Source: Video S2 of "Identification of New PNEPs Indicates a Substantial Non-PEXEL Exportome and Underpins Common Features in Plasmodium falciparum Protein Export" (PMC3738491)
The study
The authors pick candidate genes of the human malaria parasite Plasmodium falciparum (3D7) that lack the known PEXEL export motif, tag each protein with GFP, express it in blood-stage parasites growing inside human red blood cells, and test whether the protein stays in the parasite or is exported into the host cell.

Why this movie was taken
It is part of the localisation of one candidate, PF14_0045. The parasite carries a plasmid expressing a truncated PF14_0045 (first 1506 of 2895 bp) fused at its C-terminus to GFP, under the crt promoter. No drug treatment is described for this movie. It is a magnified section of one live infected red cell; Video S1 shows the whole cell. Left: GFP (green) alone, smoothed with a Gauss filter. Right: GFP overlaid on DIC (grey). Confocal microscope, 100x oil lens, 488 nm laser. 200 frames over 35 s, about 0.18 s apart; clock printed at top left. No scale bar is given.

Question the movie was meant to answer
Where is the GFP signal in this part of the infected cell, and how does it behave over time?

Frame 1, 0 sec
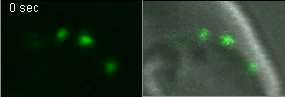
A malaria parasite lives inside a red cell that has lost its nucleus and its secretory machinery, so the parasite must build its own trafficking system there. From other work, exported proteins enter the parasite's secretory pathway, reach the vacuole around it, and cross the vacuolar membrane, many through the PTEX translocon. Some then gather at Maurer's clefts, flattened membrane sacs that the parasite sets up in the host cytosol; others occupy small chaperone-containing J-dots or the red cell membrane. Most known cargo carries a PEXEL motif, but PF14_0045 has none, so this truncated GFP fusion tests whether the protein gets out and what it joins.

Here the fusion is concentrated in three distinct foci, plus a fainter one further inward, with little diffuse GFP between them. They line up just outside a faint dark curve in DIC, on its host side, and the outermost is squeezed between that curve and the red cell edge. In the whole-cell overview (Video S1) the curve continues as the probable upper edge of the parasite, which fills much of the cell beside its pigment-laden food vacuole. That favours export but leaves foci attached to the vacuole's outer face possible. The protein sits on discrete structures: it is neither dissolved in the cytosol nor spread as a rim around the parasite. Clefts, vesicles or J-dots could all look like this. Motion will help: tethered clefts should only jitter, whereas free carriers should wander.

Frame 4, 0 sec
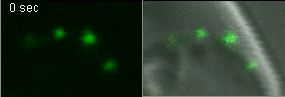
The GFP-bearing structures are moving within the host cytosol, each on its own course. In about half a second, the two upper foci drift apart: the outer one edges toward the red cell membrane while the inner one slips toward the cell interior, then partly back. The focus nearest the membrane shifts only slightly. Because the red cell edge stays put and the displacements differ, this is not drift of the whole cell. The steps are only a fraction of a focus's width and show no shared direction, which fits thermal buffeting in the dense haemoglobin solution better than directed transport, though half a second cannot separate free diffusion from jitter on a tether.

The faint inner signal becomes slightly more distinct, probably because that structure moved closer to the focal plane; it is too small a change to read as newly delivered protein. No focus splits or fuses, so the fusion protein stays with its carriers.

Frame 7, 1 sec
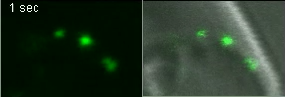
The outermost of the two upper carriers now turns back, moving step by step away from the red cell membrane it had edged toward. The reversal strengthens the case for undirected, thermally driven motion, since a motor would be expected to hold a course. The carrier also becomes brighter and more compact, while its inner neighbour dims almost in place and the faint innermost signal nearly disappears. Opposite changes within half a second argue against bleaching or new protein delivery; the structures are probably moving in depth through the thin confocal section.

The carrier beside the membrane lengthens, then shows two joined lobes whose arrangement changes between frames. It may be a flattened or elongated body turning, as a Maurer's cleft could, or two small carriers too close to resolve; movement during the laser scan could also distort its outline. The lobes never separate, so this is not evidence of fission. It stays beside the membrane, which hints at a tether but does not establish one.

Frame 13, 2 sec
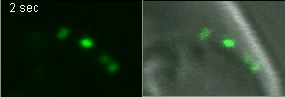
The GFP-bearing structures are being held in their own neighbourhoods. After another second of constant jostling, all three foci lie within about half a focus-width of where they began, still in the same order inside the red cell edge. By my estimate, a small free vesicle in haemoglobin solution would probably have wandered several widths by now, so restraint looks likelier than free diffusion. In other work, Maurer's clefts drift by Brownian motion in young parasites and become stationary at about 22 hours after invasion (PMC13259744), whereas J-dots are highly mobile (PMC9470956). Calling these structures "carriers" was therefore premature, since none has been seen to carry protein anywhere.

The structure beside the membrane resolves into two lobes, blurs into one elongated body, then shows two again. The lobes stay together throughout, which fits a single tilting cleft or two linked bodies better than fission. The middle focus stays bright while its outline fluctuates, and the inner one shifts slightly outward and changes shape, with no sign of protein passing between them.

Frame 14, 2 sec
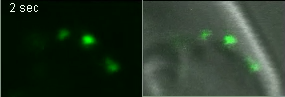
The GFP-bearing structures keep jostling independently within their own small territories. The middle body shifts by less than its own width, outward toward the red cell membrane, reversing the inward drift seen around 1 second. Its inner neighbour barely moves and the peripheral body stays beside the membrane, so the structures are not being carried along together by a shared flow or a rigid link. Another reversal without lasting progress fits thermal motion under restraint, though what does the holding, a tether or crowding by haemoglobin, cannot be seen.

In the peripheral body, the lobe farther from the membrane weakens to a short tail on the brighter one, and the two are no longer clearly resolved. Neither leaves, so a single flattened body tilting through the thin optical section still explains this best, though two linked bodies remain possible. The GFP fusion stays on these structures, with no visible transfer between them or rise in the surrounding host cytosol.

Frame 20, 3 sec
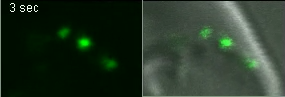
The GFP-bearing structures remain confined, and the middle body has now undone its last excursion. It steps away from the red cell membrane, swings partly back, then settles further inward, with a net shift of less than its own width. Its inner neighbour first slips inward and then returns outward while the middle body is still moving in, so the gap between them narrows. These opposed movements again rule out shared flow, and repeated returns to the same area over three seconds strengthen the case for thermal jitter under restraint, as expected of tethered Maurer's clefts, though local crowding could also confine them.

The middle body briefly broadens and dims, then becomes compact and bright again, probably because it tilts or shifts in depth. The peripheral body shows two lobes once more before they blur together, so the weakened lobe was not lost. Despite the closer approach, the two upper bodies neither touch nor visibly exchange the fusion protein.

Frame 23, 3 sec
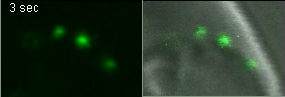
The inner of the two upper GFP-bearing bodies makes the main move, slipping toward the cell interior and reopening the gap that had just narrowed. It first shifts slightly outward, then takes two successive steps inward, together a little over half its own width. A run that short is expected by chance in thermal motion and does not call for a motor. The middle body stays put, then shifts sideways, roughly along the red cell edge, so the pair again separates without having touched or visibly exchanged the fusion protein.

The peripheral body loses its inward extension within one frame and becomes a single compact spot, then dims slightly while staying beside the membrane. No fragment leaves it, so a tilting cleft or an overlapping second body still fits better than fission. The faint innermost signal returns as a broad haze, perhaps a structure out of focus, but it is too weak to identify. The host cytosol gains no visible diffuse GFP.

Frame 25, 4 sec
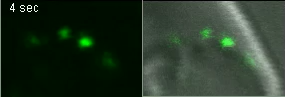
The inner of the two upper GFP-bearing bodies cancels its inward run. It jumps outward by about three quarters of its width within one frame, then settles slightly back. The middle body first stays nearly in place, then shifts a little outward, so the gap narrows and partly reopens without contact. A quick reversal after two inward steps supports the earlier reading that the run was chance thermal motion within a confined territory.

The innermost haze holds for a frame, then condenses into a small, distinct focus. That supports a fourth discrete structure entering the focal plane rather than a patch of dissolved protein. It lies nearer the parasite's edge than the inner body does, and whether it is in the host cytosol or at the vacuole's edge cannot be told here.

The peripheral body dims and stretches roughly along the red cell membrane while the middle one brightens. With no GFP visible passing between them, tilting or movement in depth is likelier than transfer, and a flattened cleft remains plausible.

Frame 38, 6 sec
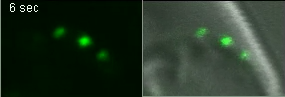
The peripheral GFP-bearing body now makes its longest excursion so far, sliding along the red cell membrane toward the middle body. It first condenses from its stretched form into a compact spot, steps toward the middle body, slips back, then moves on again with a large last step. Its net shift approaches its own width, but its distance from the membrane hardly grows, so it keeps to the narrow strip between the parasite's probable edge and the red cell membrane. It is therefore not fixed at one point; a slack tether, sliding along a surface or crowding in that strip could all restrain it. A faint haze remains near its former position, perhaps a second body or lobe out of focus, but it is too weak to call a split.

The inner body slips inward, returns, then slips inward again and elongates, while the middle one scarcely moves. Such unequal, uncoordinated motion still fits thermal jitter of separately confined structures, plausibly Maurer's clefts. The innermost structure fades to almost nothing, probably leaving the focal plane, with no visible GFP release or transfer.

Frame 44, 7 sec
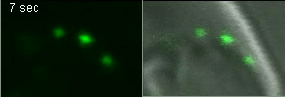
The peripheral GFP-bearing body slides back from its longest excursion so far, shifting in uneven steps, mostly along the red cell membrane, by about three quarters of its width. Its partial return is compatible with a slack tether or with crowding, without showing which. Midway it fades to a diffuse smear, then recovers as a compact spot within about 0.4 seconds, too fast for bleaching and new delivery. It most likely dipped out of the focal plane or turned. The haze left behind earlier does not emerge as a separate body, which weakens the idea of a split.

The inner body wanders outward toward the middle one, then snaps back in a single frame, and the two do not merge. The middle body shifts little, but its long axis tilts one way and then the other, as expected of an elongated or flattened body, such as a Maurer's cleft, turning in place; scan distortion could contribute. The innermost structure returns only as faint haze, still unidentified.

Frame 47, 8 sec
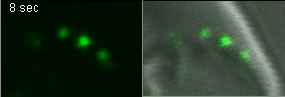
The three main GFP-bearing bodies draw closer together without touching, each still jostling on its own. The peripheral one sets off again toward the middle body, mostly along the red cell membrane, covering about half its width in two similar steps and then nearly stopping. The inner body holds still, then takes two steps outward. These nearly opposite moves rule out a shared flow, and runs this short are still expected by chance in restrained thermal motion.

The peripheral body trails a faint tail back toward the position it has just left. Because a trailing haze also appeared on its earlier excursion, I was too quick to discount it: a second lobe or linked body now looks more plausible, though no separation is seen.

The middle body dims and broadens, then brightens, probably by tilting or moving in depth. The innermost haze gains a small focus at its outer edge, again favouring a discrete structure over dissolved protein.

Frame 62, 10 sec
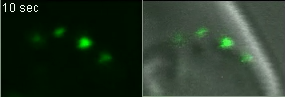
The peripheral GFP-bearing body settles for over two seconds at a displaced station, about one and a half widths along the red cell membrane from where it began, and comes closest to the middle body without contact or fusion. Only near the end does it start back, by about a third of its width, dimming and elongating, probably by tilting. Pausing far from its starting place means its territory is wider than simple jitter on a short tether would suggest.

The body's tail, on the side it came from, first strengthens into a broad shoulder, then shrinks away within about half a second, leaving a compact spot. The changing tail supports a second lobe or linked body swinging through the focal plane, since no fragment departs.

The inner body slips inward by about half its width, returns, holds for about a second, then slips inward again, while the middle body scarcely moves. Revisiting the same ground after ten seconds favours confinement of these two over free diffusion. The innermost signal nearly vanishes, then returns as a small focus, again favouring a discrete structure moving in depth. No diffuse GFP appears between the bodies, so the fusion protein stays with them.

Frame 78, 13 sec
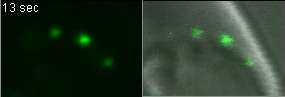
The peripheral GFP-bearing body slides back along the red cell membrane, away from the middle body, partly returning, then going out again, for a net shift of roughly half its width. The middle body scarcely moves until a small late step away from it. The inner body wavers, then slips inward in late steps, and its outline changes from elongated to blunt, probably by turning. Such halting, separate moves still fit restrained thermal motion, though the peripheral body's slow return is longer-lasting than jitter.

The innermost structure comes into its sharpest focus yet near 12 seconds, as a compact spot as bright as the peripheral body, then fades to almost nothing within two seconds. That is strong support for a fourth discrete body that is usually out of the optical section, and its loss while its neighbours stay bright points to movement in depth.

The peripheral body blurs while moving and ends compact, without its tail and with no fragment departing. The dark DIC curve beneath the foci has not changed, and it runs between the middle and peripheral bodies without clear GFP along it. The fusion protein remains on the bodies.

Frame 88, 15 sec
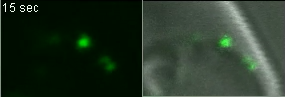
The inner GFP-bearing body leaves the optical section. It first shifts a little outward, then, over about half a second to a second, slips inward and toward the parasite's edge by most of its own width while its peak brightness falls about fourfold, ending as a barely visible haze. The movement and the fading are continuous, and the middle body stays far brighter beside it, so movement in depth explains this better than bleaching. No GFP spreads into the host cytosol, which argues against release.

The peripheral body stays compact for the first second while it slides back along the red cell membrane to its starting neighbourhood, completing an excursion of about ten seconds. It then dims and stretches toward the middle body, and finally resolves into two touching lobes. The second lobe's return after its tail had vanished favours a persistent two-lobed cleft or a linked pair turning through focus, rather than fission. A separate neighbour drifting into view remains possible.

The middle body hardly travels, but it broadens, dims and looks patchy before becoming compact and bright again. A flattened sac tilting from face-on to edge-on, as a Maurer's cleft might, would do this, though noise could cause the patchiness.

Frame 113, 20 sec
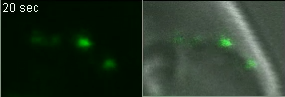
The innermost GFP-bearing structure comes back into the optical section at the place it has held all along. It brightens over about four seconds and at times condenses into a distinct spot, sharpest near 19 seconds, while the inner body beside it stays weak where it sank, close to the parasite's edge. Movement in depth remains likelier than new delivery, since this structure has faded and returned repeatedly.

The peripheral body blurs, shows two lobes again at about 17 seconds, then becomes one compact spot with only a brief tail. Repeated loss and return of the second lobe, with no fragment seen leaving, supports a turning cleft or linked pair.

The middle body stays in place, but broadens and dims near 19 seconds before partly recovering, as a tilting sac would. Very faint GFP lies between it and the peripheral body for about a second around 18 seconds, along the dark DIC contour. It could mark a membrane link, but an out-of-focus lobe or blur is as likely.

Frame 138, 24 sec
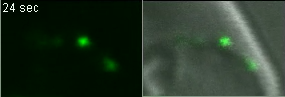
The GFP-bearing bodies stay confined after 24 seconds, and the fusion protein remains on them. The peripheral body slips outward along the red cell membrane by up to half its width, pauses near 21 to 22 seconds, then returns. The middle body only wavers around its place and regains much of the brightness it had lost. The short, reversed excursion again fits restrained thermal jitter.

The peripheral body changes from compact to slender, then broadens toward the middle body at the end, as expected of a turning cleft or linked pair; no fragment leaves. The two inner signals fade, and the one nearer the middle body briefly sharpens around 23 seconds before weakening again, probably by moving in depth.

The dark DIC contour now runs clearly beneath the inner signals as well, where at first there was a separate dark patch, so all the bodies lie on the host side of one curved line, probably the edge of the parasite or its vacuole. The inner signal now lies closer to it than the inner body did at the start. The foci could therefore be in host cytosol next to the parasite or attached to the vacuole's outer face.

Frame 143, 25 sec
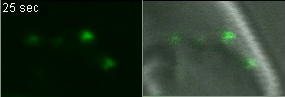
The middle GFP-bearing body breaks its long stillness, edging away from the parasite and the peripheral body, with its largest step last, for a net shift of about three quarters of its width, and it dims as it goes. The peripheral body jumps outward along the red cell membrane in a single frame, then returns over the next two. A faint tail toward the middle body appears during this jump, and the body ends notched, again fitting a turning cleft or linked pair. Such unequal, partly reversed moves still suggest restrained thermal jitter.

The innermost structure brightens unevenly into a distinct spot within a second while its neighbour stays weak. It is probably returning to focus, with no visible transfer from the neighbour.

The middle body moves off the dark DIC contour on the side away from the parasite, so it is not fixed to that line. If the contour is the vacuole's edge, this favours a host-cytosol location, though DIC shading cannot settle it.

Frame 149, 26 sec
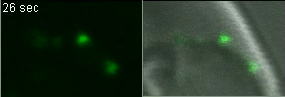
The peripheral GFP-bearing body opens into two lobes joined by a faint bridge, then closes up again within about a second. It stretches along the line toward the middle body, and its lobes are clearest about 0.4 seconds in, the one nearer the red cell membrane brighter. They blur together and end as one broad, compact body, shifted along the membrane by about half its width. This favours linked bodies or a cleft turning from edge-on to a more tilted view over fission, though two overlapping neighbours remain possible.

The middle body broadens and dims briefly, then sharpens while moving back toward the parasite, undoing much of its recent excursion. Its return close to the dark DIC contour means that excursion gives only weak support for a host-cytosol location, but it again fits restrained thermal jitter.

The innermost structure fades to haze while its weak neighbour persists and does not brighten, suggesting a loss of focus rather than transfer of the fusion protein.

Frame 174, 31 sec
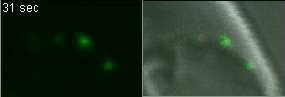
The GFP-bearing bodies stay on their own ground through 31 seconds, and the fusion protein stays with them. The middle body first edges away from the parasite, then drifts back toward it within about a second or two and ends close to the dark DIC contour. The peripheral body wavers along the red cell membrane, moving toward the middle body, back, and toward it again, with each shift less than its own width. These unequal, reversing paths still fit restrained thermal jitter.

The peripheral body shrinks from broad to small and dim within about a second and stays dim, with no second lobe or departing fragment. A change this quick suggests that a lobe has left the focal plane. Slow bleaching or focus drift probably adds to it: the middle body is compact and brighter near 29 seconds before broadening and dimming, as a tilting sac would, but even at that best it stays below its brightness early in the movie.

The innermost haze nearly vanishes, then faintly returns, while its neighbour persists as a weak spot that ends slender. Neither gains GFP as the outer bodies dim, so transfer remains unsupported.

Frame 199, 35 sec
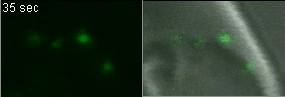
The GFP-bearing bodies end the 35-second recording still confined, in their original order and carrying the fusion protein. The middle body wavers close to the dark DIC contour until about 34 seconds, then runs away from the parasite by most of its width and comes about halfway back. The inner neighbour moves toward it around 33 seconds, then slips back and toward the parasite without contact.

The peripheral body elongates, broadens and brightens near 34 seconds, then shrinks and dims. This brief recovery supports a turning cleft or linked pair. Over the whole movie, though, both outer bodies have slowly lost brightness, the middle one by roughly a third to a half at its peak, so gradual bleaching or focus drift lies beneath the quick changes. The innermost structure vanishes around 32 to 33 seconds, then returns, again probably through focus.

Overall, restrained motion without visible transfer suits loosely tethered Maurer's clefts better than roaming J-dots, but no cleft marker confirms this, and the contour leaves host-cytosol location less than certain. If they are clefts, the N-terminal part of PF14_0045 encoded by the first 1506 bp is sufficient for PEXEL-independent export.

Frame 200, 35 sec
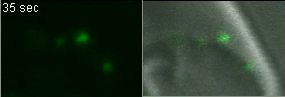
The GFP-bearing bodies make one last small adjustment without changing their arrangement. The inner body shifts toward the middle one by roughly half its width, while the middle body leans slightly the other way, so the gap narrows without contact. The peripheral body holds its place beside the red cell membrane. Steps this small are within the jostling seen throughout and add no sign of directed transport.

The innermost structure fades from a soft spot to a barely visible haze within one frame. Its neighbour does not brighten and no GFP spreads around it, so the structure probably left the thin optical section again rather than releasing or passing on the fusion protein. The middle body is still the brightest, but at about half its early peak; a slow loss of that kind could be bleaching or focus drift, and it cannot explain so abrupt a change in the innermost structure.

The reading is therefore unchanged: the fusion protein stays on discrete, confined bodies, plausibly Maurer's clefts. A cleft marker and a vacuole-membrane marker would be needed to confirm that identity and the host-cytosol location.

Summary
The malaria parasite must build its own trafficking system inside a red cell that lacks one. Its exported proteins cross the vacuole membrane and, in other work, may gather at Maurer's clefts. Here the truncated PF14_0045-GFP stays on three main bodies and a fainter inner one, with little diffuse GFP. In the first seconds the bodies jostle independently, by less than their own width and with frequent reversals. From about 4 s the peripheral body slides along the red cell membrane toward the middle body, by about one and a half widths. It is farthest out at about 8 to 10 s and is back where it began by about 15 s. It shows one or two lobes at different times, with no fragment seen leaving.

Near 15 s the inner body slips toward the parasite's edge and dims about fourfold, probably by moving in depth; a weak signal stays there to the end. The innermost structure fades and returns at its own place throughout, sharpest near 12 s. The middle body keeps to its place but loses roughly a third to half of its peak brightness, so slow bleaching or focus drift is likely as well. Restrained thermal motion and movement through focus explain the rest best; no directed transport, fusion or protein transfer is visible.

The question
The movie answers partly. The GFP signal is in discrete foci inside the red cell edge, lined up on the host side of a dark DIC contour that is present from the first frame. In the whole-cell overview (Video S1) that contour looks like the edge of a large, pigmented parasite. Behaviour is clear for the two outer bodies: they move independently, the middle one within its neighbourhood, and the peripheral one within a longer track between the contour and the red cell membrane (compare 0, 8–10, 15 and 35 s).

Export is supported but not proven, because foci attached to the vacuole's outer face would look similar. No continuous GFP rim follows the contour, unlike the rim with projections in the PF13_0191 movie (Video S3), so the fusion does not coat the vacuole. Maurer's clefts are plausible, but no marker confirms them.

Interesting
1. The peripheral body repeatedly gains and loses a second lobe (2–3, 15, 17 and 26 s; a tail at 8–9 s). It could be a turning cleft, linked bodies or overlapping neighbours. I am moderately confident that fission is not the cause. Fast volumetric super-resolution imaging or electron tomography could test this.

2. The peripheral body's slow excursion runs almost entirely along one line, with little movement across it. That could mean a long tether, sliding along a membrane, or confinement in the thin strip of cytosol between parasite and red cell membrane; the cause is unknown. In other work, clefts move by Brownian motion in young parasites and become stationary at about 22 hours, and loss of the tether protein MAHRP2 leaves more of them mobile (PMC13259744). Calibrated 3D tracking with a cleft marker, across parasite ages and after tether disruption, could separate these explanations.

3. Very faint GFP lies between the outer two bodies for about a second around 18 s, along the dark contour. This could be a membrane link or an out-of-focus lobe. My confidence is low. Vacuole-membrane and lipid markers, followed by correlative electron microscopy, would show which.

